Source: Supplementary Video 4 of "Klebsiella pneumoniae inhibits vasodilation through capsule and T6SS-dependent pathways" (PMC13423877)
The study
The authors use rat mesenteric arteries kept alive outside the body, together with human endothelial cells, to ask whether and how the bloodstream bacterium Klebsiella pneumoniae affects the control of vessel diameter.

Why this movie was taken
It shows one infected artery tested with 1 µM acetylcholine (ACh), a drug that acts on the endothelium and is commonly used to provoke vessel widening. A second- or third-order mesenteric artery from a male Sprague Dawley rat is tied onto glass cannulas in a pressure myograph (37 °C, 70 mmHg). The label '10^4 Kp43816' gives the dose (colony-forming units) and strain placed inside the vessel; the methods give 1 h of infection, then 10 µM phenylephrine to constrict the vessel, then ACh in the chamber. Whether phenylephrine is already present in the first frame is not stated. A label marks the ACh addition. Single greyscale view from an infrared microscope, with no fluorescent marker; outer diameter is the quantity measured. No clock or scale bar is visible in the frames supplied, and the frame interval is not stated.

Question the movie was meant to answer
Does the outer diameter of the infected artery change after 1 µM ACh is added, and if so, how and for how long?

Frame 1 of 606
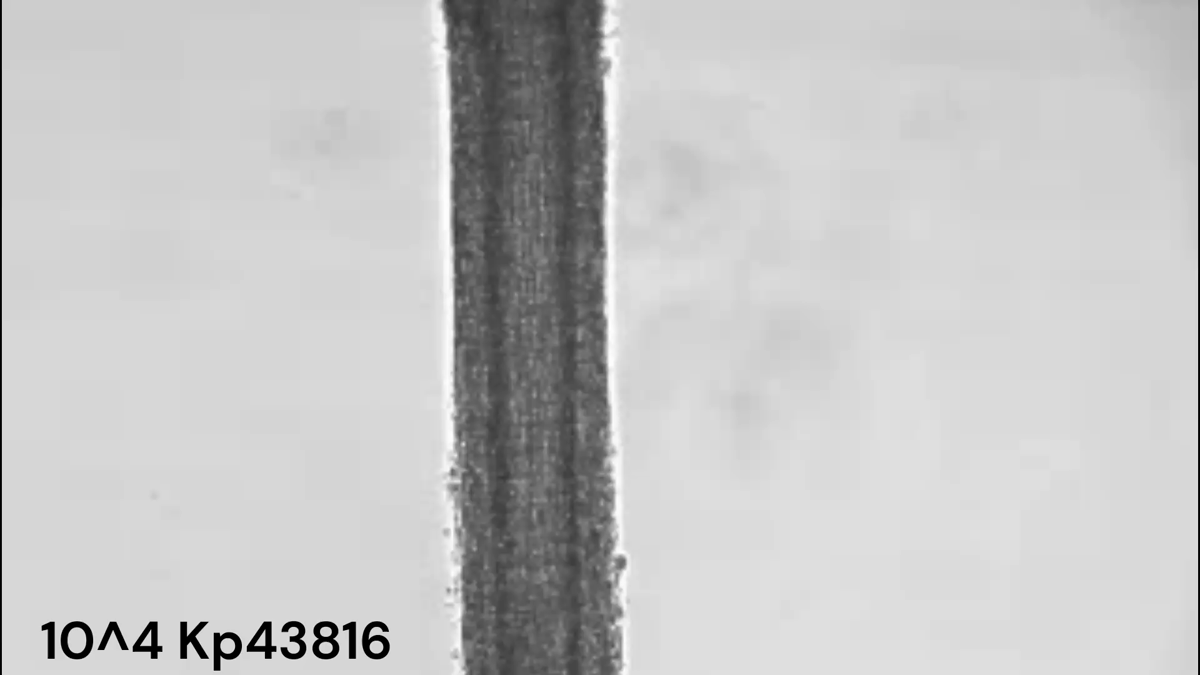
The artery is a pressurised muscular tube whose diameter reflects a balance between 70 mmHg pushing outward and smooth muscle pulling inward. Circumferentially wrapped muscle cells form most of the wall, endothelium lines the lumen, and an adventitia covers the outside, probably the source of the ragged tags on the outer edge. Phenylephrine acts on muscle α1-adrenoceptors, raising calcium and driving actomyosin contraction. ACh normally acts on endothelial muscarinic receptors instead: endothelial calcium rises, and nitric oxide plus, especially in small mesenteric arteries, endothelium-dependent hyperpolarisation relax the muscle. Widening after ACh would therefore require both a responsive endothelium and muscle able to relax; the experiment asks whether that holds after Klebsiella has been inside the lumen.

No ACh label has appeared, so this is the pre-ACh state. The artery is intact and fairly uniform in calibre, with no focal spasm or bulge. Two darker lines probably mark the inner wall borders, leaving a lumen only about half the outer width. Such thick walls suggest active tone, consistent with phenylephrine already acting, but without a relaxed reference this remains a guess. Neither bacteria nor individual endothelial cells can be identified, so endothelial health must be inferred from the diameter response.

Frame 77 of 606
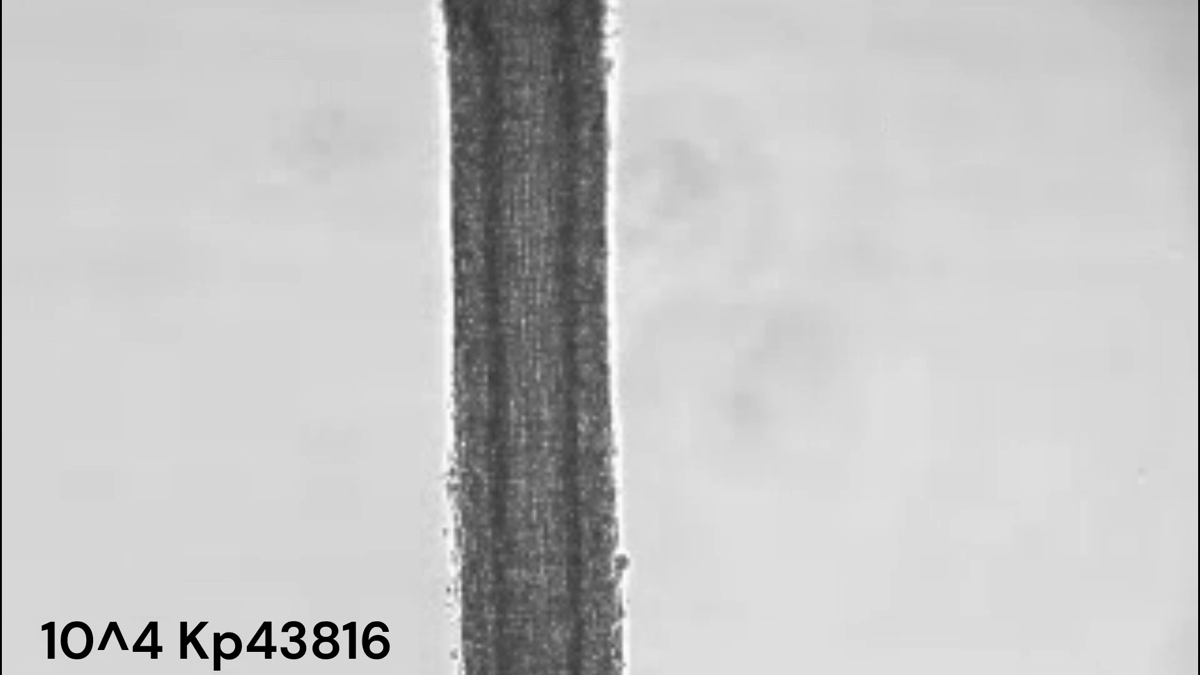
The artery holds a nearly steady calibre: it widens by only about 1% at mid-vessel, slightly more at the lower end, and ACh has still not been labelled as added. Wall tension and the 70 mmHg distending pressure therefore remain almost in balance, with no sign of the muscle constricting and at most a trace of lost tone. If phenylephrine is already present, its constriction has probably reached a plateau; a relaxed vessel held at constant pressure would look equally still, so stability alone does not show active tone.

The muscle also shows no rhythmic vasomotion, which micromolar phenylephrine often provokes in rat mesenteric arteries and which depends on crosstalk with a nitric-oxide-producing endothelium (PMC7418934). Any swing in diameter stays within about 0.2%. Without a known frame interval, very slow oscillations cannot be excluded. This almost flat baseline is useful because a later diameter change would stand out from spontaneous drift. It says nothing yet about whether the endothelium still responds after infection.

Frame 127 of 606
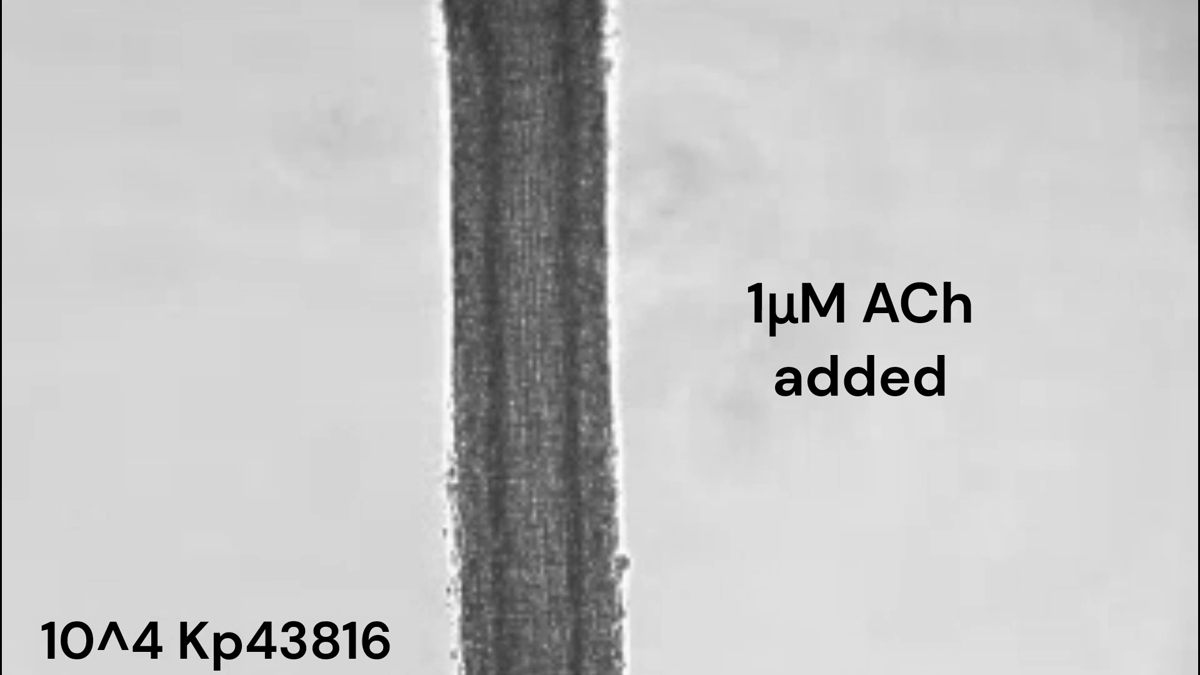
The artery has now been challenged with ACh but has not yet answered: its outer calibre and probable inner wall borders are unchanged from the baseline as the label comes up, so smooth muscle tension still balances the 70 mmHg load. This is too early to call a failed response. ACh enters the chamber, so it must mix through the bath and diffuse inward through the adventitia and muscle layers before reaching the endothelium. In healthy mesenteric arteries, endothelial calcium release, nitric oxide production and hyperpolarisation follow, and muscle relaxation usually appears within seconds to tens of seconds of the drug's arrival.

The muscle also shows no early narrowing, so there is no sign of ACh directly contracting it through its own muscarinic receptors, an effect that can be unmasked in some arteries when the endothelium is damaged. The label may not mark the exact moment of addition, so any later delay can be judged only roughly.

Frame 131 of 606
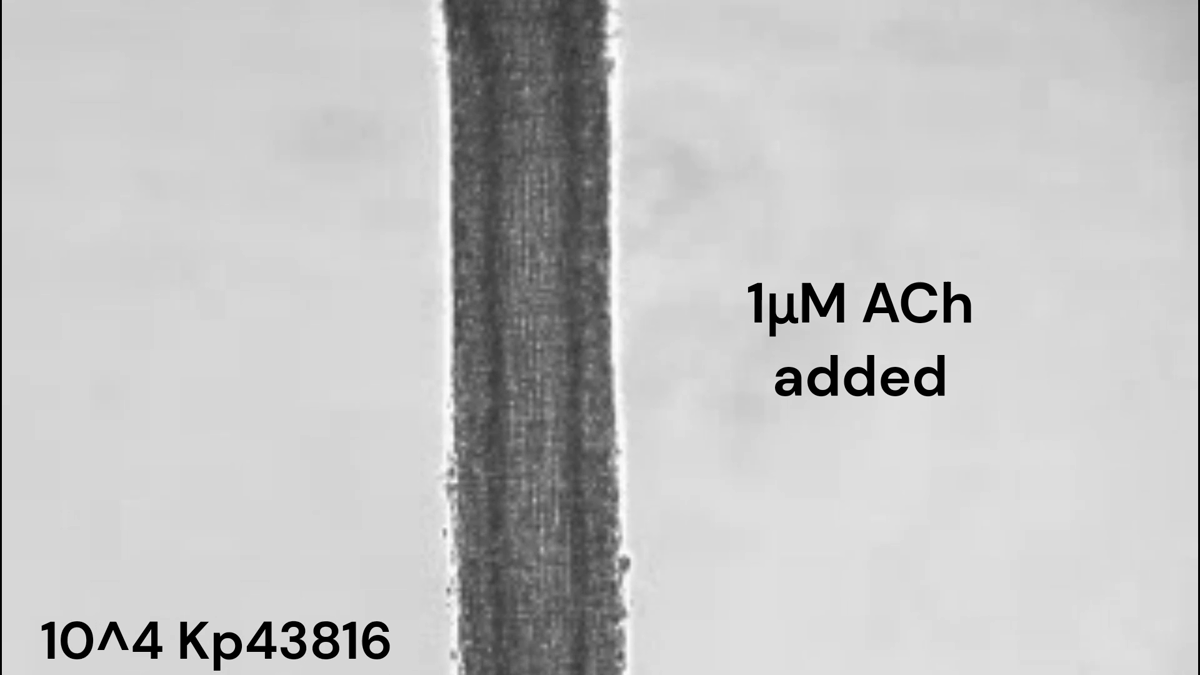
The artery may be starting to relax, but any widening is still near the limit of what can be resolved. Both outer borders lie slightly farther apart, by roughly a few percent, most clearly in the lower half, where the adventitial tag has moved outward while the opposite border has moved the other way. Movement in opposite directions fits a small loss of muscle tone better than sideways displacement of the vessel, although altered refraction in the stirred bath could mimic it.

A large, out-of-focus shadow passes beside the vessel and clears, probably fluid or a pipette disturbing the bath as ACh goes in. This refines the earlier caution about timing: the label does seem to sit close to the real addition. If the widening continues, it would suggest that ACh has reached an endothelium still able to signal to the muscle after infection. One small step cannot establish that, nor separate nitric oxide from hyperpolarisation.

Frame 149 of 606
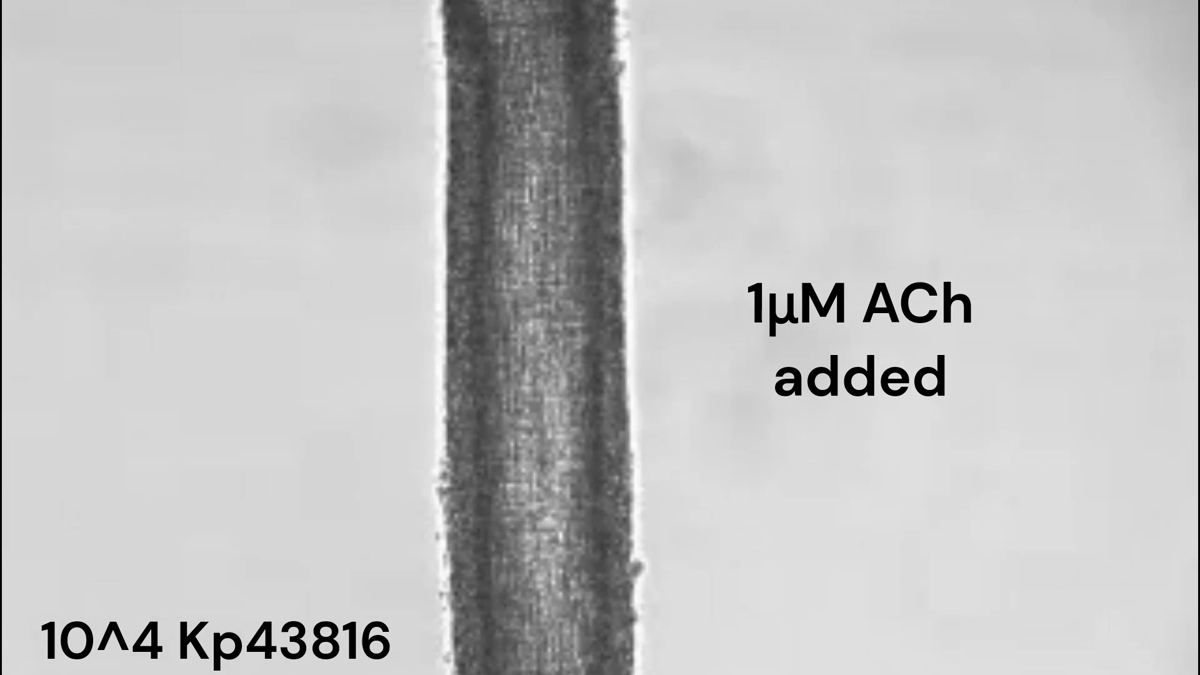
The artery is now clearly dilating: its smooth muscle is giving up tension and the 70 mmHg load is pushing the wall outward. Outer diameter has grown by about 13% at mid-vessel since the last note, gradually at first and faster towards the end. The whole visible segment widens, so the earlier tentative widening was real, but the upper end gains only about 8%.

The probable lumen widens proportionally more, by about a third or more, while the wall thins and the vessel centre transmits more light. That is how a nearly incompressible wall behaves when its circumferential muscle cells lengthen. It also supports the earlier guess that the vessel held active tone, probably from phenylephrine.

ACh does not normally relax this muscle directly, so at least some endothelium probably still senses it and signals onward after infection. Widening that starts everywhere together fits ACh arriving along the whole vessel, or relaxation spreading through gap junctions, which carry ACh dilation for millimetres in rat mesenteric arteries (PMC6221078). Whether infection has weakened or shortened the response remains open.

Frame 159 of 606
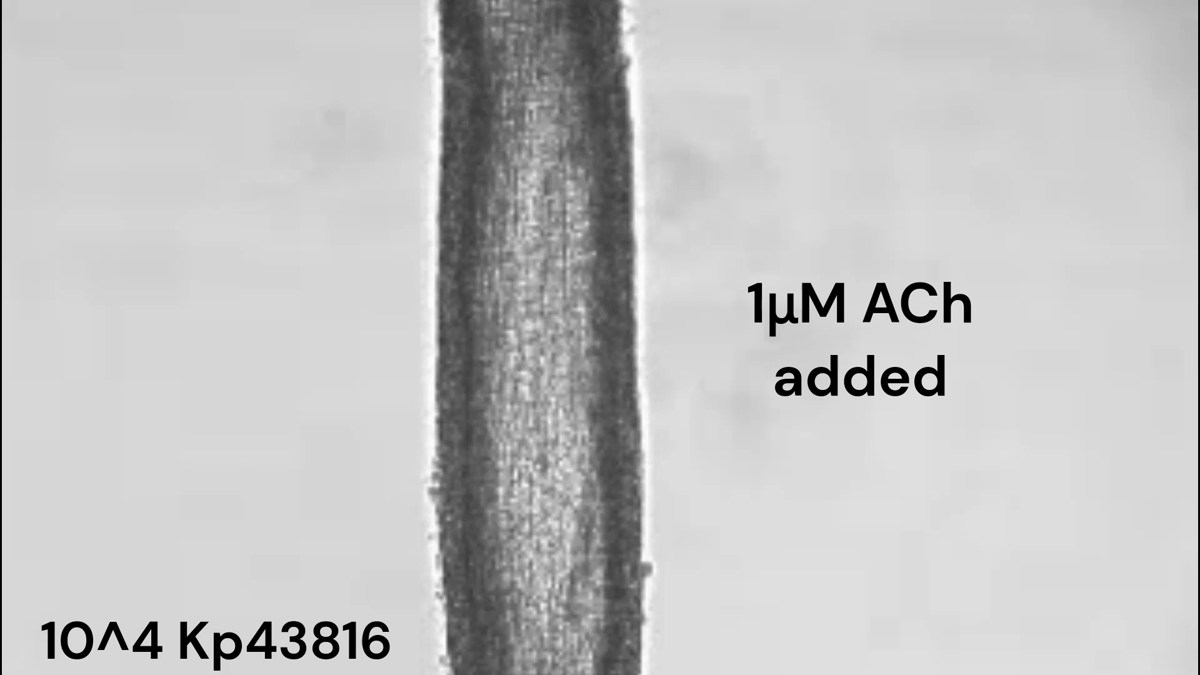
The artery is still dilating, with no sign of a plateau: its muscle is shedding tension faster than a new balance with the 70 mmHg load can be reached. Outer diameter grows by about another 11% through the middle of the segment, at a sustained and slightly quickening pace. The lumen widens, the side walls thin and the centre transmits more light, so muscle cells are still lengthening around the circumference.

The unevenness between segments is growing. The middle and lower parts lead while the upper end gains only about half as much, giving the vessel a slight barrel shape. ACh may have reached some regions first, or muscle tone or endothelial signalling may vary along the vessel; in healthy arteries, endothelial cells of differing ACh sensitivity are clustered (PMC4836367). Patchy infection damage is possible but untested here.

Progressive relaxation fits falling muscle calcium and slowing cross-bridge cycling, through nitric oxide, hyperpolarisation or both. Whether the dilation lasts is still open.

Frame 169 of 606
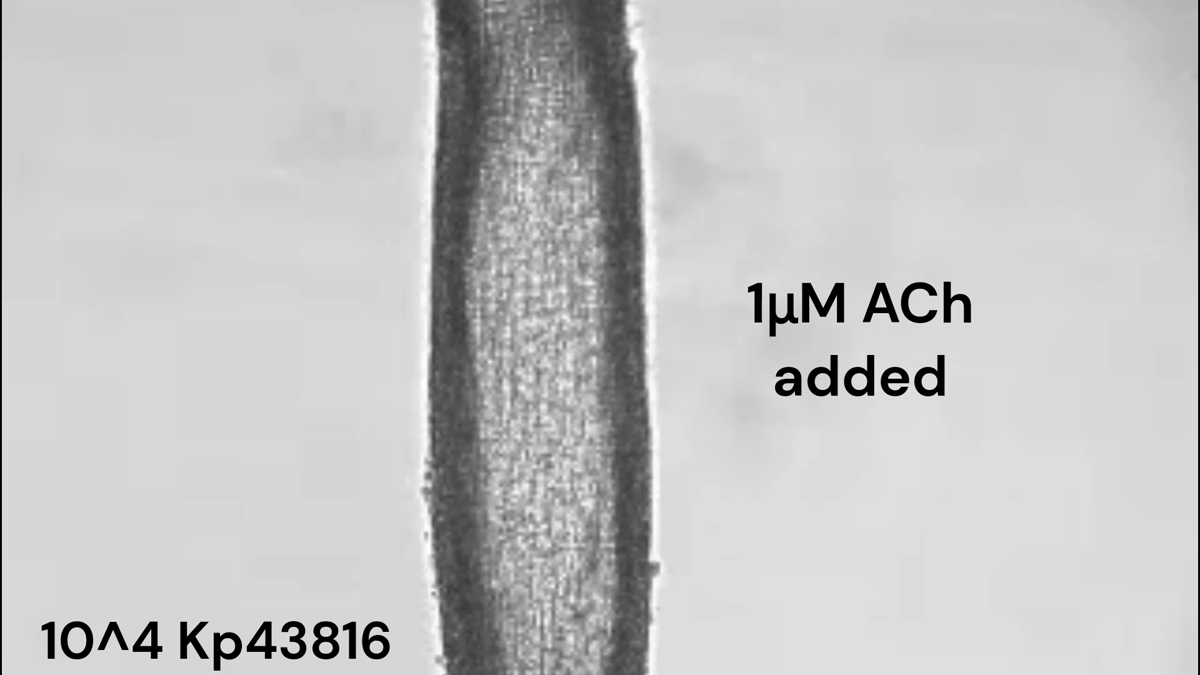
The artery is still dilating without a plateau, and the relaxed region now reaches further toward the upper end. Outer diameter gains roughly another 9% at mid-vessel and 7% lower down, at a fairly steady pace. The lumen widens by about a quarter to a third at mid-vessel as the side walls thin. The upper-middle lumen, which had lagged, opens faster than the middle and partly catches up. The extreme upper end widens by only about 5%, leaving a narrower neck above a clear shoulder.

This partial catching-up makes a fixed patch of unresponsive endothelium less likely for the upper-middle region. It fits either delayed ACh arrival or hyperpolarisation conducted through gap junctions; slower muscle relaxation there is also possible. The neck may still be lagging, or may be locally impaired.

Lengthwise streaks in the vessel centre give way to a finer mesh where dilation is greatest. These were probably folds of the intima and internal elastic lamina, flattened as the muscle let go, further supporting strong tone beforehand.

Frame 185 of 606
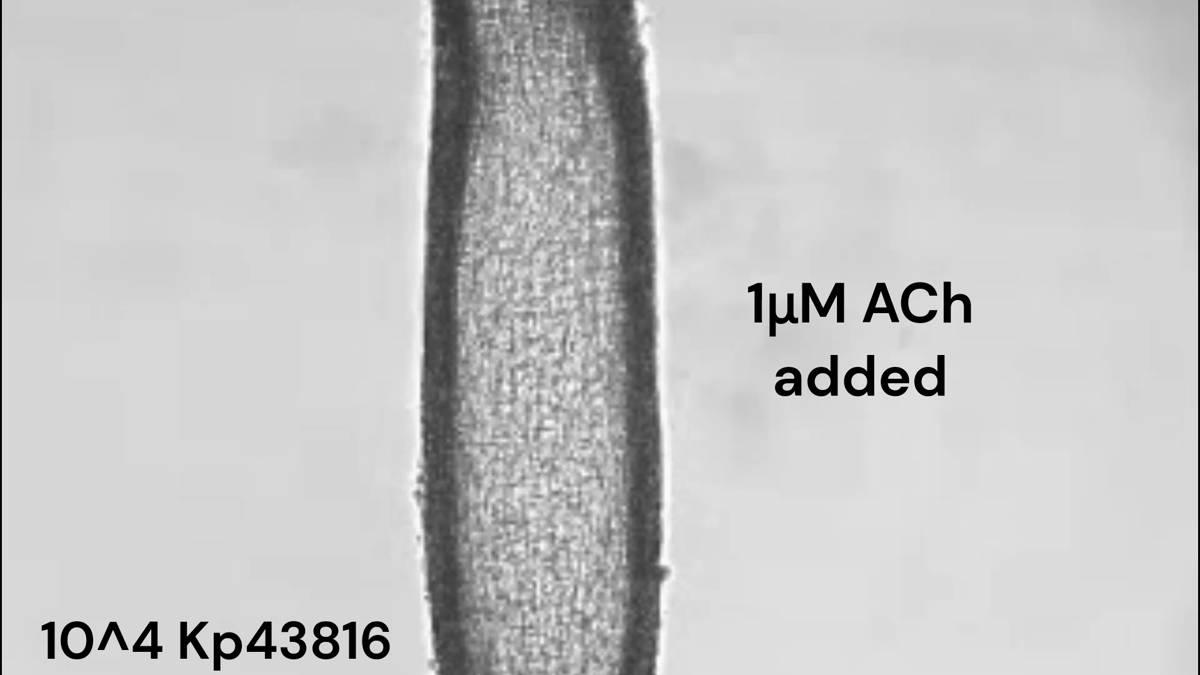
The artery is still relaxing, but more slowly: outer diameter gains about 8-9% at mid-vessel over sixteen frames, where the previous 9% took ten. The lumen widens by nearly a quarter while the side walls thin, keeping the wall's cross-section nearly constant, as expected if the muscle cells lengthen without losing volume. This is deceleration, not yet a plateau.

As muscle tone falls, elastin and then collagen take up more of the 70 mmHg load and stiffen the wall. The artery may therefore be nearing its passive limit, or the endothelial signal may be levelling off; without a fully relaxed reference diameter, these cannot be separated.

The lower end widens about as much as the middle, and the upper neck by about 7%, so the neck is responding, not inert. This weakens the idea of a fixed unresponsive patch, although some impairment there remains possible. Enough endothelial signalling survives infection to drive a large dilation, but its persistence is untested.

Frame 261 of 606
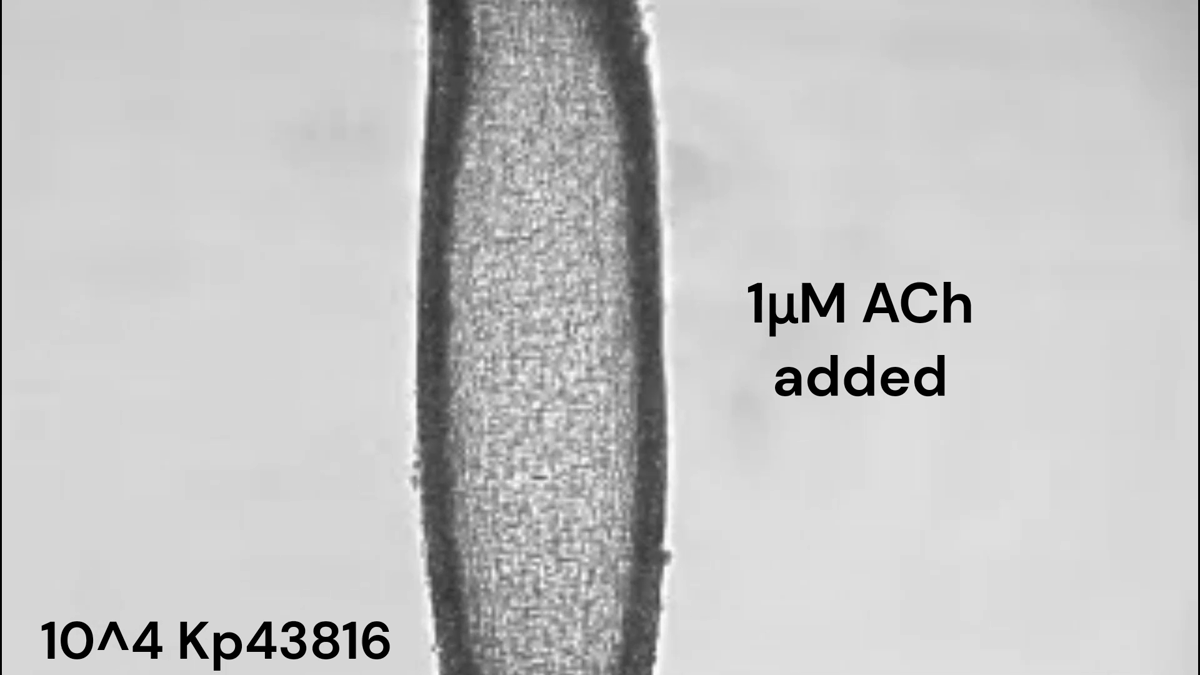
The artery has reached a near-plateau: muscle relaxation and the 70 mmHg load are almost in balance, now at a much wider calibre. The dilation comes in two steps. Outer diameter at mid-vessel gains about 3% early in the interval, sags by about 1%, then creeps up to its widest around frame 247, roughly 60% above the calibre before ACh. By now it has slipped back slightly, by under 1%. The shallow dip is shared by the whole segment, so dilator signalling or muscle tone probably fluctuates rather than holding fixed. No rapid vasomotion is visible, and the dilation is largely maintained, probably by endothelial signalling that keeps muscle calcium low while ACh remains in the bath. Collagen and elastin loading could also limit further widening, and without a passive diameter the completeness of relaxation remains unknown.

The upper neck gains a few percent but stays narrower, while the lower end ends slightly narrower, restoring the barrel shape. This need not be local return of tone: around frames 187-195 the whole segment slides abruptly toward the upper end, so a narrower stretch probably moved into view. A slide this sudden looks mechanical, from the cannulas or chamber, rather than a wave of contraction.

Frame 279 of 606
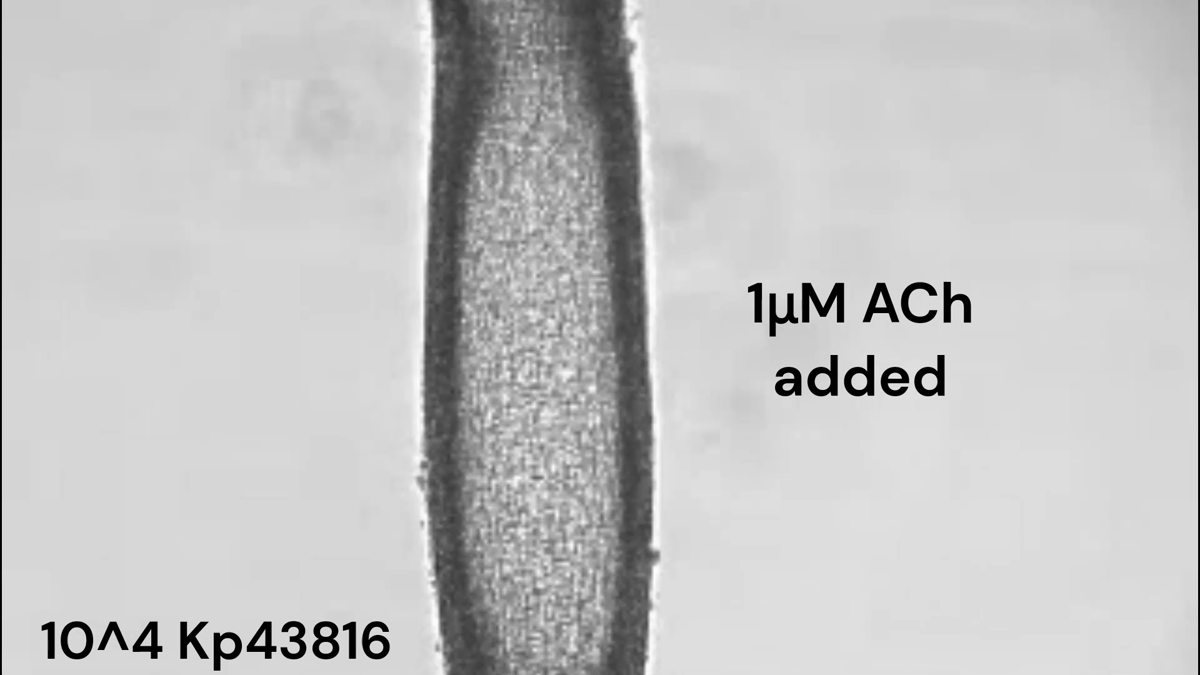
The artery is constricting again: its muscle is regaining tension and pulling the wall inward against the 70 mmHg load, so the near-plateau was brief. Outer diameter falls about 9% at mid-vessel, slowly at first and then in sharp steps, while the lumen loses about 17% and the side walls thicken. The wall jumps inward around frame 273, springs partly back by about 2% within a few frames, then jumps in further. Adventitial tags on opposite sides move toward each other with little lengthwise shift, so this is real narrowing rather than a different stretch sliding into view. The upper end narrows slightly more, and its shoulder spreads down the vessel.

Upper, middle and lower muscle jump and rebound together. This looks like the start of vasomotion riding on returning tone, as synchronised muscle calcium oscillations would produce, although one rebound could also come from a pressure disturbance.

The label still shows ACh added and no washout is indicated. Phenylephrine, if still present, is probably reasserting itself as the endothelial signal fades. Muscarinic desensitisation, waning endothelial calcium, ACh breakdown by cholinesterase or infection-impaired signalling could all contribute; arterial endothelium does retain cholinesterase activity (PMC5157078). From this artery alone, the shortened dilation cannot be attributed to Klebsiella.

